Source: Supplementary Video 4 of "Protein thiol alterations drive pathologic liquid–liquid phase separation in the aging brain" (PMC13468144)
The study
The authors map oxidation and persulfidation (SH to SSH, formed through hydrogen sulfide, H2S) of protein cysteines in mouse brain, and test in purified proteins and cells whether these modifications affect condensates. One protein studied is G3BP2, a stress granule protein with a single cysteine (C73).

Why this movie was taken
It is a test-tube experiment with purified, unlabelled G3BP2; there are no cells. 20 µM G3BP2 was incubated for 10 min with 40 µM DTNB (Ellman's reagent, which puts a TNB group on the cysteine) and 50 ng/µl total RNA from mouse striatal cells, giving droplets (condensates). Then 50 µM H2S was added, to turn the TNB adduct into a persulfide, and recording started. Single panel, differential interference contrast (grey relief image, no fluorescent marker), 60x objective. The printed clock (h:min:s) runs from 0 to about 20 min. The black scale bar is unlabelled; the matching figure gives 10 µm.

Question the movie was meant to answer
Does adding H2S change preformed G3BP2-TNB droplets, and if so how and when?

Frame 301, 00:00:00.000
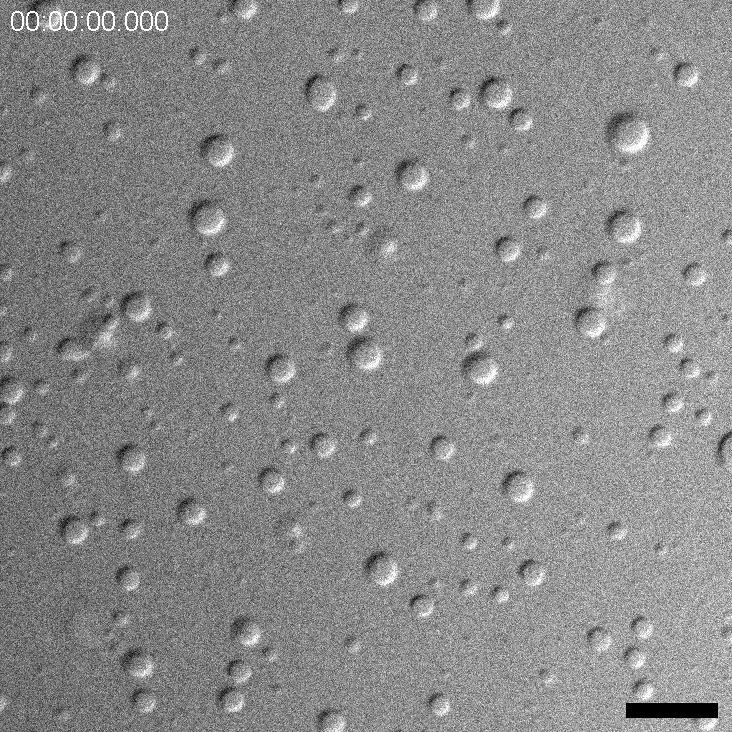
The system is a two-component condensate: purified G3BP2 and RNA separating from solution into dense droplets. In cells, G3BP proteins build stress granules by pairing through their NTF2-like domain, which forms a homodimer in G3BP1 crystals [PMC3852005], and binding RNA through their C-terminal RNA-binding regions, so that many weak contacts join dimers and RNA into a network. The only cysteine, C73, lies in the NTF2-like domain, so a group attached there could alter the dimer or its contacts; that is a possibility, not something this movie can show directly. Here C73 should carry TNB. H2S should attack that mixed disulfide, release TNB and leave a persulfide, a much smaller group. The test is whether the network survives the swap.

At time zero the G3BP2-TNB condensates are intact. Contrast comes from their refractive index, which differs from the surrounding solution because they are protein-rich. Nearly all are round and smooth, as expected when surface tension shapes a liquid, and range from under 1 µm to about 4 µm across, with no visible internal cavities. One large droplet near the top is oval, and an elongated hazy body lies at left, so a few may be held out of shape, perhaps by the glass. A few neighbours touch or nearly touch without having merged, so fluidity is not yet shown. Hazy ones probably lie out of focus, still settling. H2S is already present, but one frame cannot reveal a response.

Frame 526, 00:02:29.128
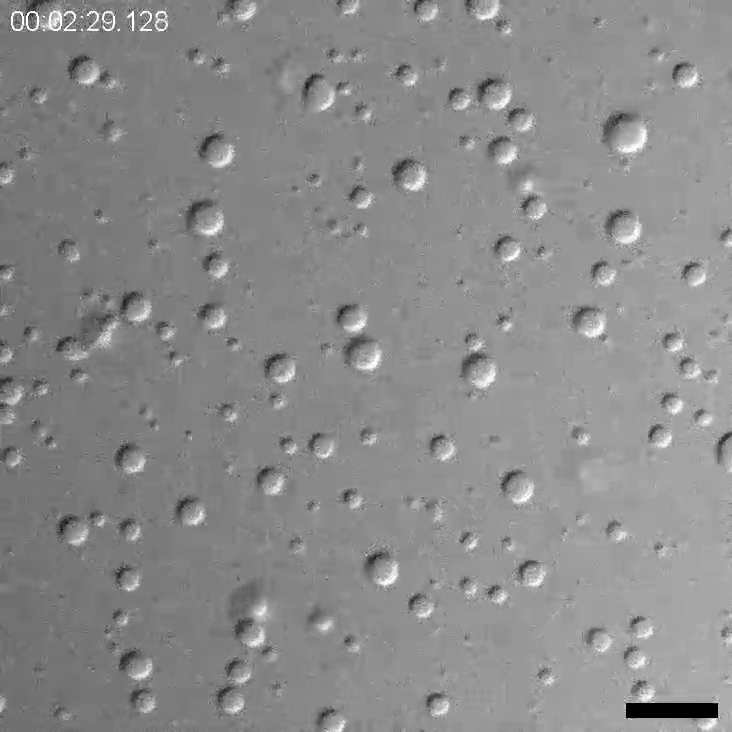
The G3BP2-TNB condensates withstand the first two and a half minutes with H2S. The settled droplets keep their sizes, smooth outlines and positions, and none shows a cavity, so the protein-RNA network is neither dissolving nor visibly rearranging. H2S is small enough to enter a micrometre-sized droplet within about a second, so slow entry is unlikely to explain the delay. More probably the exchange at C73 is still incomplete, partly because DTNB was in twofold excess and any left over competes for H2S, or the network tolerates many exchanged sites. The movie cannot tell these apart, as it does not report the chemistry.

The visible changes are delivery by gravity: blurred droplets drift through and some come to rest in focus, including two mid-sized newcomers. The close neighbours seen at the start remain separate, so they may not truly touch, may be held by the glass, or may be very viscous.

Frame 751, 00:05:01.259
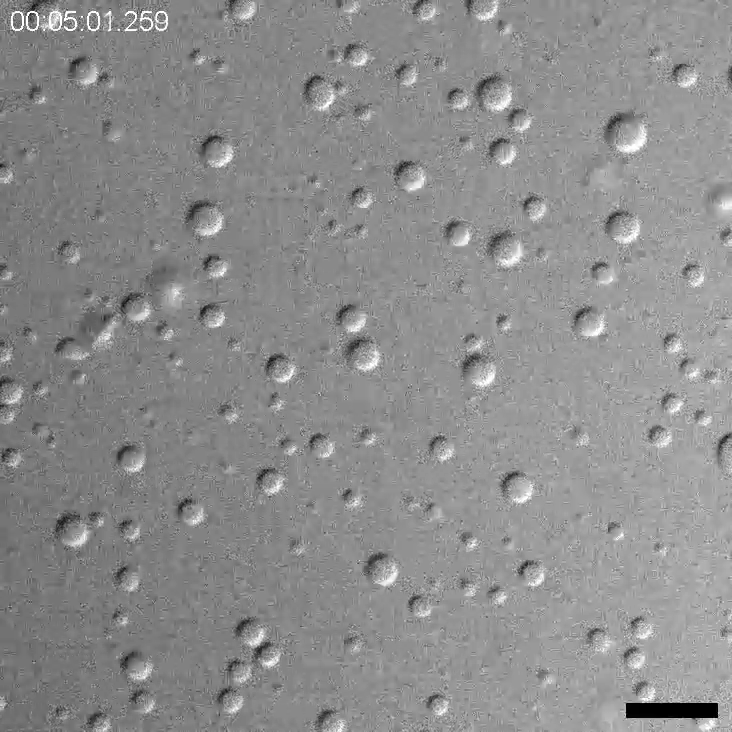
The G3BP2 condensates now show that they are liquid, because three sinking droplets merge with settled ones. In the upper right-centre a droplet comes down on a settled one from about 3 min 10 s and the pair is a single body half a minute later, widening from roughly 2.6 to 3.5 µm, about two and a half times the volume. Nearer the top another joins a large neighbour at about 3 min 28 s and is almost round some 20 seconds later, and at lower left a pair touching at about 3 min 54 s is round within roughly half a minute, widening from 2.9 to 3.4 µm. Surface tension can therefore still pull protein and RNA into one sphere, so the network's contacts break and re-form. The oval droplet near the top stays oval throughout and rounds only slightly, far more slowly than these fusions, so it is more likely held by the glass than finishing a fusion.

A slight response may also be starting. Settled droplets that gained nothing kept their width to within 1% for the first two and a half minutes, but by five minutes they are about 3% narrower, roughly a tenth less volume, all in the same sense and without losing sharpness. That is too small to notice by eye and shows no cavities. Fusion itself need not reflect H2S, since liquid droplets would coalesce without it.

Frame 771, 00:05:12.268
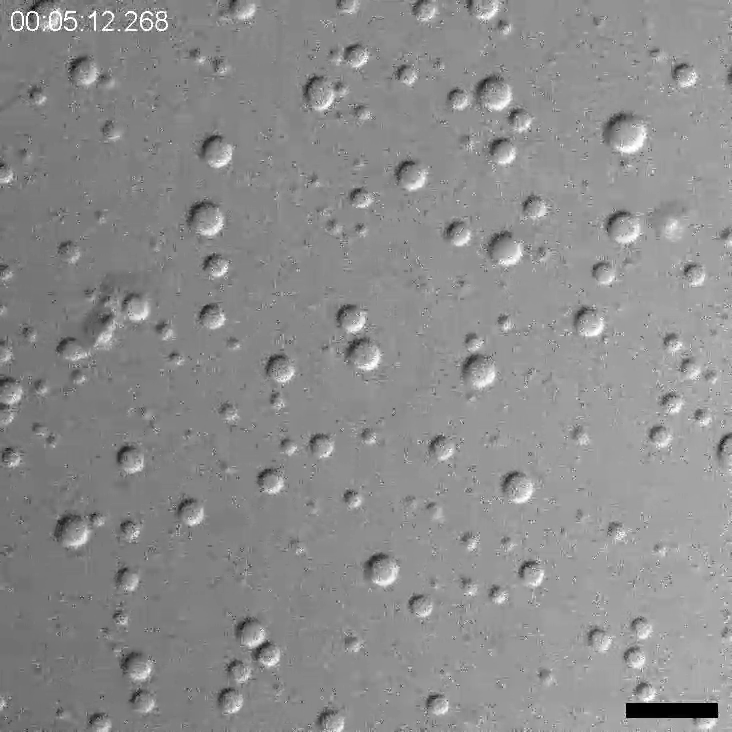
Over these 11 seconds the settled G3BP2 condensates do not visibly respond to H2S: their sizes and outlines hold, and none dissolves or gains a cavity. The fine specks now scattered over droplets and solution alike are image noise, not internal structure.

What moves is the suspended population. A blurred droplet at the right edge travels about 6 µm, and another at left drifts the same way across a settled droplet. Their shared direction suggests slow bulk flow more than Brownian motion. The settled droplet keeps its diameter after the crossing, so the drifter most likely passed above it without fusing. Coalescence needs contact at the same height, which supports the view that apparent neighbours need not touch.

Beside it, an oval droplet lies next to a hazy, elongated body that lingers through the interval. They could be in contact or just overlapping at different depths, so I would not call this a fusion or an effect of H2S.

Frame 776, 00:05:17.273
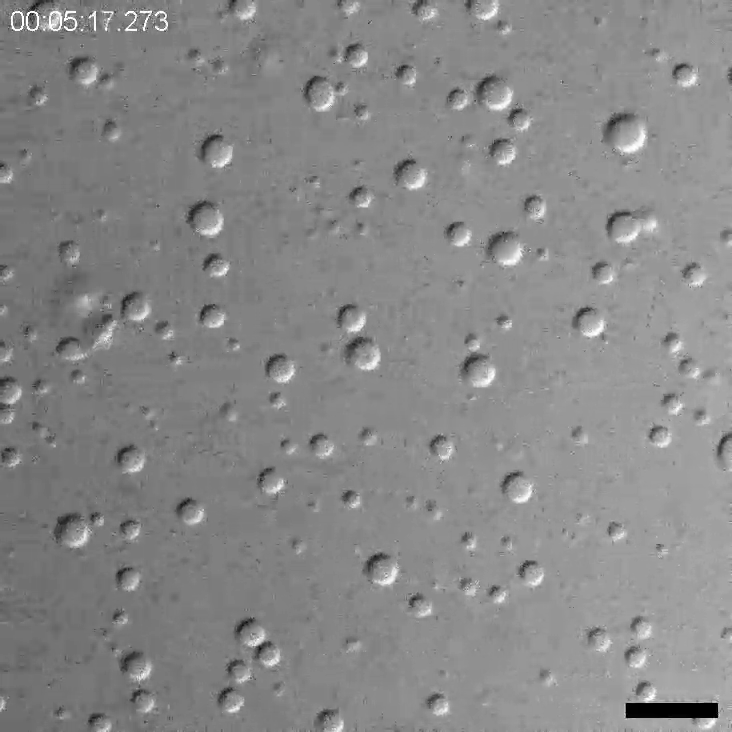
The suspended G3BP2 droplets keep delivering material to the settled layer, and one has reached a possible partner. The drifter near the right edge moves about 2 µm in these 5 seconds, mostly in the last two, and sharpens as it comes close to the focal plane. It now abuts or overlaps a settled droplet about 3.4 µm wide. Both outlines remain distinct, so this is an encounter, not yet a fusion; if they truly touch, surface tension should merge them within about half a minute, as it did the earlier pairs.

The left drifter continues the same way and clears the droplet it crossed, which is unchanged, supporting passage above it. The elongated body beside the oval droplet stays put while the drifter leaves, so it is probably held on the glass; it could be a deformed condensate or foreign debris.

The other settled condensates neither vanish nor gain cavities in these seconds. Any response to H2S remains the slight, slow narrowing seen by five minutes, which is too gradual to register over such a short interval.

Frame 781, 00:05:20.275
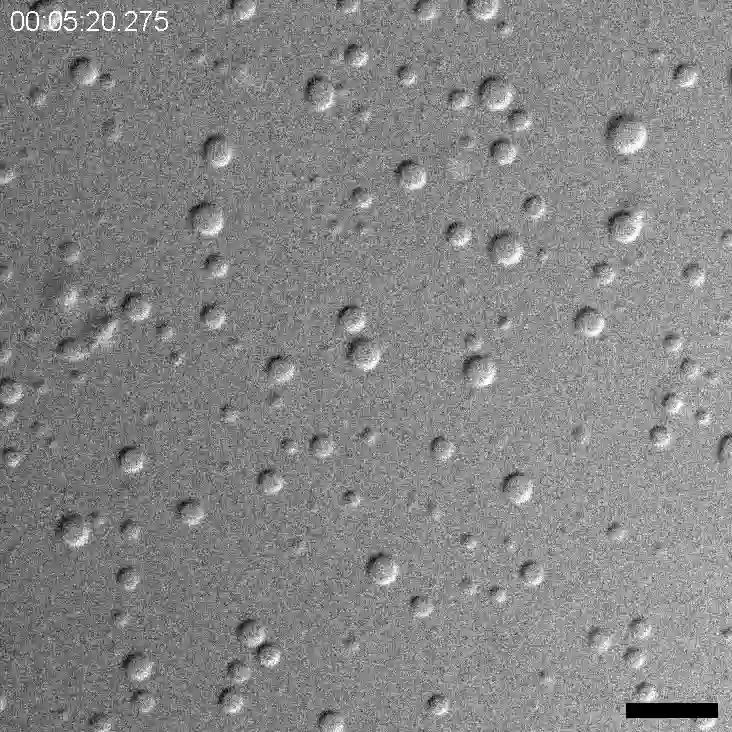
The arriving G3BP2 droplet now overlaps its settled partner near the right edge, but the pair is not visibly coalescing. Their separate outlines read as one body with a bump on the side from which the drifter came. The drifter nevertheless keeps going, covering about 1.5 µm in 3 seconds, close to the nearly 2 µm covered by the left-hand drifter in the same direction. A droplet caught by fusion should slow and be drawn into a sphere, so continued travel fits gliding over the partner at a different height better than contact. Only rounding into a single, slightly larger sphere would confirm fusion.

The oval droplet and the elongated body beside it look almost continuous, possibly through a connecting neck. Image noise and compression differ between these frames, so the join may not be new.

The noise also makes the smallest droplets look fainter, which should not be read as dissolution over these 3 seconds. Larger condensates keep their outlines and show no clear cavities.

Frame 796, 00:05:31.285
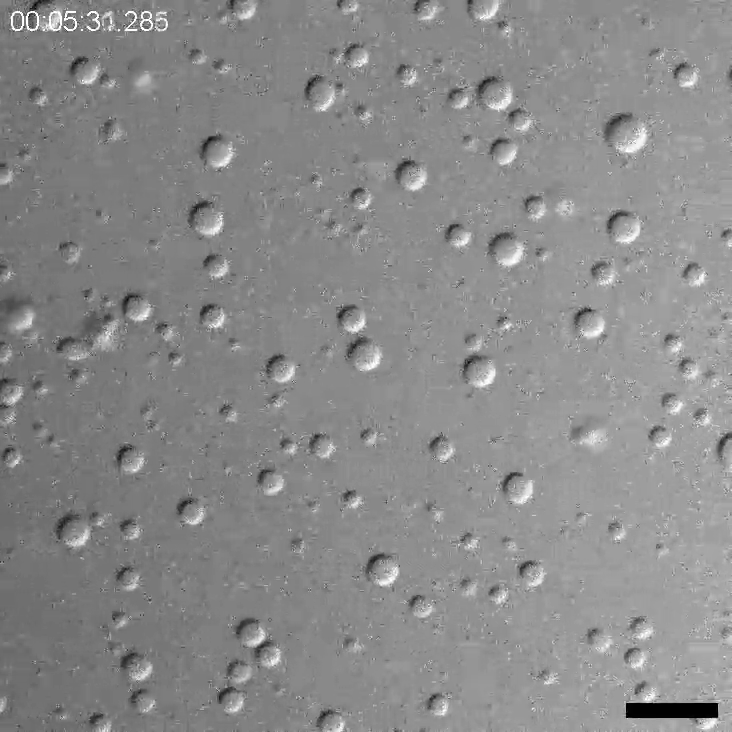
The suspended G3BP2 droplet near the right edge passes over its settled partner without coalescing. It reappears on the far side, still a separate body about 6 to 7 µm past the partner, which stays round at its original width of roughly 3.4 µm. Overlap in the image is therefore not contact, and the two lay at different heights.

The suspended droplets share one direction but not one speed: this one moves about 0.7 µm/s, the left drifter about 0.5 µm/s, and a newcomer entering lower down at the right and a blurred one near the top about 1 µm/s. That fits bulk flow that slows near the glass. The left drifter sharpens as it goes, so it is probably sinking into focus.

The oval droplet and the elongated body still lie side by side without merging. The smallest droplets are clear again and have not dissolved. No settled condensate shows a cavity. Compared with the first two minutes, though, those that have not fused are now about 4% narrower, roughly a tenth less volume, and the largest has gone from about 4.2 to 4.1 µm. Protein and RNA have probably begun to leave slowly, too little to see in any single droplet.

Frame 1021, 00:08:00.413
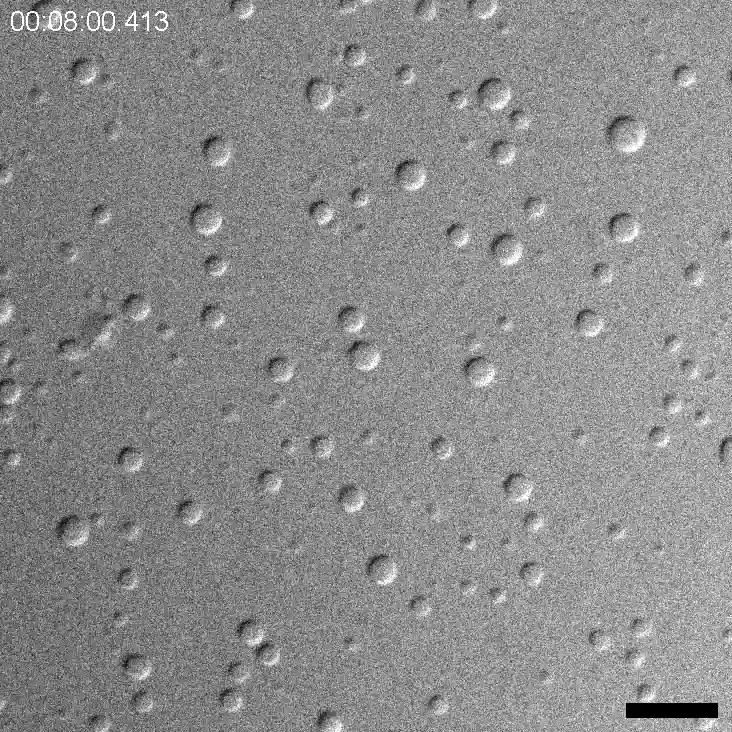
The G3BP2 condensates are losing material while still behaving as liquids. Settled droplets that receive nothing narrow steadily and in step: by eight minutes they are about 9 to 10% narrower than in the first two minutes, roughly a quarter less volume, and the largest has gone from about 4.2 to 3.9 µm. Large and small droplets all shrink, so this is not ripening, in which large droplets grow at the expense of small ones. Their rims stay sharp and their contrast for a given size falls little, so a focus shift is unlikely and the droplets are getting smaller more than more dilute. That is what would happen if the concentration needed for phase separation were rising, so that protein and RNA return to solution; loss of TNB from C73 is the probable cause, though the movie does not report it.

The network still rearranges quickly. The lower drifter, probably the one entering at the right in the last note, passes two settled droplets and sinks onto a small one in the lower centre. The pair is lumpy at about 6 min 20 s and a single sphere within the next 25 seconds, widening from about 2 to 3 µm, so most of its material came from the newcomer.

The drifter that passed over its partner probably also landed, becoming the new droplet above centre, and the left drifter has come to rest at the edge. These arrivals add material without offsetting the general loss. The elongated body beside the oval droplet neither moves nor rounds, which favours foreign debris or glass-held material.

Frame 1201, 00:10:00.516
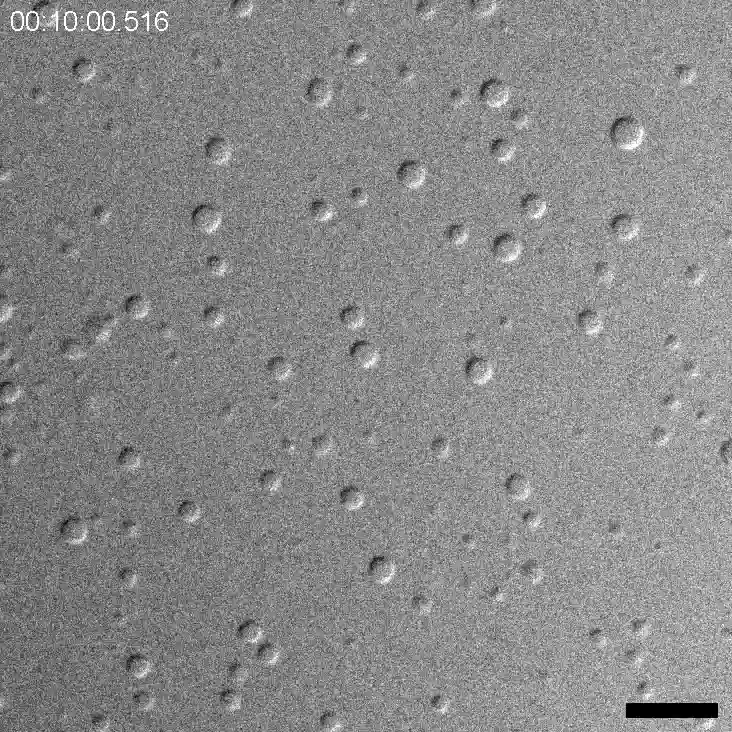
The G3BP2 condensates keep shrinking, now fast enough to see by eye. The largest droplet, near the upper right, narrows from roughly 3.9 to 3.5 µm, mid-sized ones lose around a tenth of their width, and many of the smallest fade almost to background. Since the start the droplets have lost a little under half of their volume. Graininess does not explain this, since both frames are similarly noisy, and the rims stay crisp, so focus is unlikely to either. Relief for a given size falls only slightly, so the dense phase still has nearly its original density while its volume falls, as expected if molecules leave at the surface because phase separation now needs a higher concentration. Loss of TNB probably weakens the contacts holding the network, although the time course alone cannot prove that.

What remains is still liquid: right of centre a settling droplet meets a smaller one at about 9 min 12 s, and the lumpy pair becomes a single, slightly egg-shaped body over the next 40 to 50 seconds, widening from about 2.0 to 2.6 µm. It rounds more slowly than the earlier, larger pairs, which might reflect falling surface tension, although one pair cannot show that. Another drifter passes several settled droplets without merging. No cavities are visible.

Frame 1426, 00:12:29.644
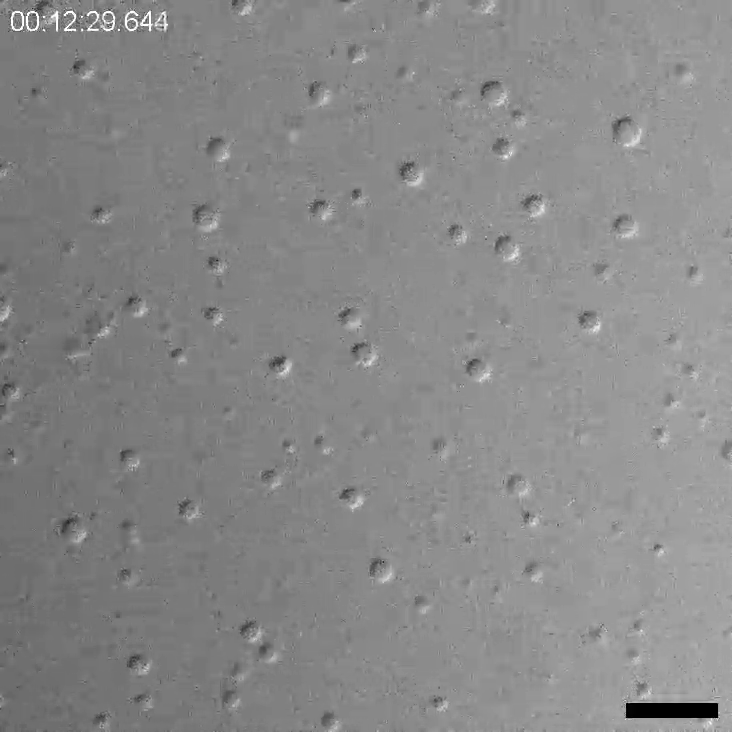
The G3BP2 condensates keep giving up protein and RNA to the surrounding solution, and the remaining dense phase now begins to thin as well. The largest droplet narrows from about 3.5 to 3.1 µm, losing roughly a third of its volume if it stays near-spherical, and mid-sized neighbours shrink too. The decline is gradual, without bursting or splitting, as expected if weakened contacts let molecules escape continuously. Small droplets fade most, consistent with their higher surface-to-volume ratio, but compression now erases faint objects and roughens outlines, so I would not count every vanished one as dissolved.

The remaining large condensates stay round, but their relief falls by about a quarter more than their smaller size explains. A smaller optical path for their width means that they are less dense, flatter, or both. No clear cavities form. Delivery continues, since a few small droplets sharpen as they settle, but it does not offset the loss. Progressive TNB removal at C73 by H2S is the probable driver, though a control without H2S would be needed to exclude spontaneous shrinkage.

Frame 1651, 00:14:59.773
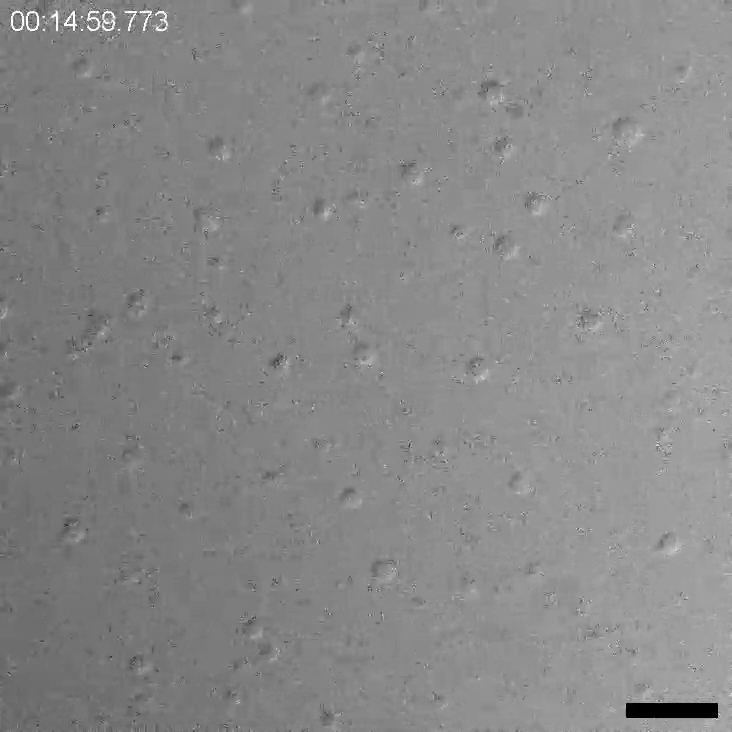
The G3BP2 condensates have almost stopped narrowing and now lose protein and RNA mainly by becoming more dilute. The largest stays about 3.0 to 3.2 µm wide, yet its relief falls to about half or less, as it does in most mid-sized neighbours. Earlier the droplets shrank at nearly constant density; now the dense phase is probably approaching the composition of the surrounding solution as the weakened contacts fail, though flattening on the glass would also shorten the optical path. Compression exaggerates the fading, but frames stored with their full grain show the same steady decline, so it does not explain all of it.

Many small droplets are now hard to tell from background, and some mid-sized ones are barely traceable. One droplet, about 2.6 µm wide, drifts in at lower right from about 12 min 41 s and settles by 12 min 56 s where a smaller one lay; the two are a single body about ten seconds later, a probable fusion. It arrives with strong relief and then fades too, so recent arrivals are not spared. No cavities or splitting are visible.

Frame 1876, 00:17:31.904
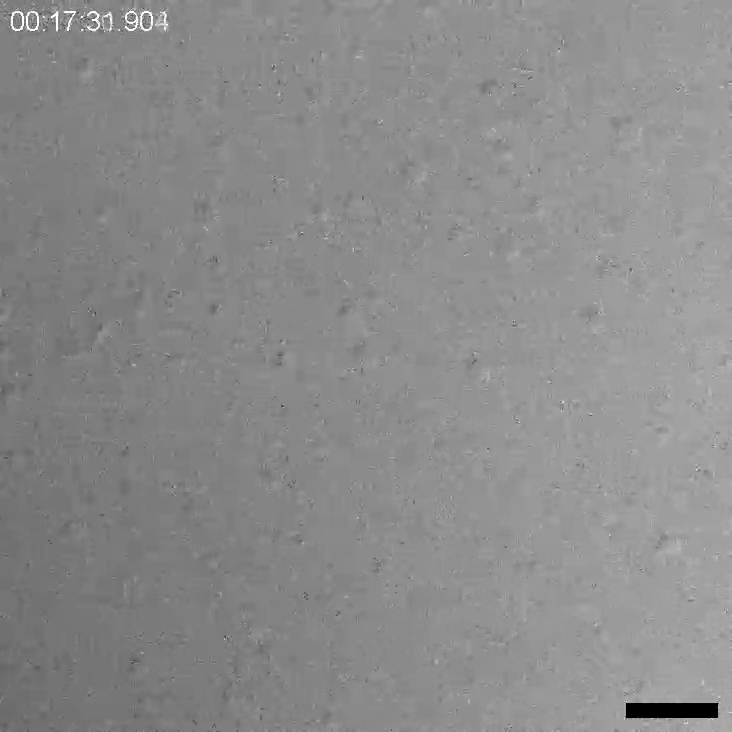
The G3BP2 condensates are now so dilute that little optical contrast separates the protein-RNA network from the solution. Large and mid-sized droplets still have recognisable outlines at about 15 min 50 s, and in single views most are only traces soon after, but they have not gone. When neighbouring frames are averaged, about two thirds of the 90 or so droplets that were settled at twelve minutes are still detectable at 17 min 30 s, in their original places, and the largest keeps a faint outline. The sudden look of the loss is therefore mostly compression hiding weak relief; grainy, fuller frames show a smooth decline that slows after about 16 min 40 s. Fading in place without breaking up or drifting away supports dilution throughout the droplet as its composition approaches that of the solution.

The late arrival at lower right has the strongest remaining relief. The elongated body at left fades along with the droplets, as condensed protein and RNA held on the glass would, which weakens my debris interpretation.

H2S probably drives this by removing TNB from C73, but the movie cannot separate loss of TNB from gain of the persulfide, or exclude spontaneous dissolution.

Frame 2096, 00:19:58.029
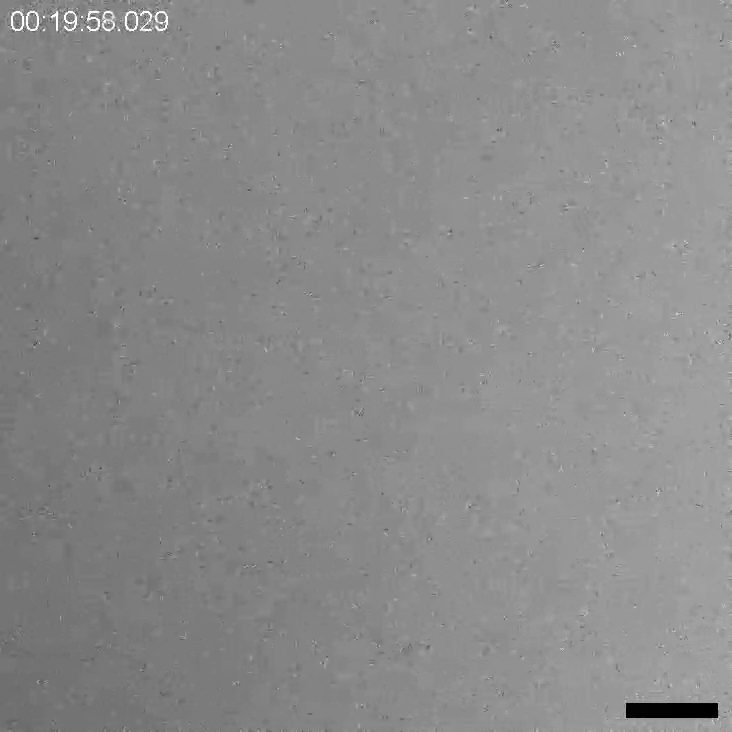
The G3BP2 condensates finish dissolving, and protein and RNA now appear to share one mixed solution. Very faint remnants stay in place at nearly steady relief until about 18 min 40 s, when averaged frames still show more than half of the droplets that were settled at twelve minutes. They then vanish within about a minute: about a third remain detectable near 19 min 5 s, a fifth or fewer near 19 min 20 s, and almost none by 19 min 33 s or at the end. Compression could hide very dilute or submicrometre remnants and may sharpen this last drop. Focus drift alone should leave blurred droplets, and no newcomers drift in. No solid residue is visible, so these droplets had not hardened irreversibly. The elongated body also vanishes, so it was more likely glass-held condensate than debris.

The response was therefore about three minutes of stable size, then roughly sixteen minutes of gradual loss: shrinkage at nearly constant density to about ten minutes, then thinning of the dense phase, and finally disappearance. This order could arise if C73 exchange gradually raises the concentration needed for phase separation until it exceeds what is present. That model, and H2S as the cause, still need chemical measurements and a no-H2S control.

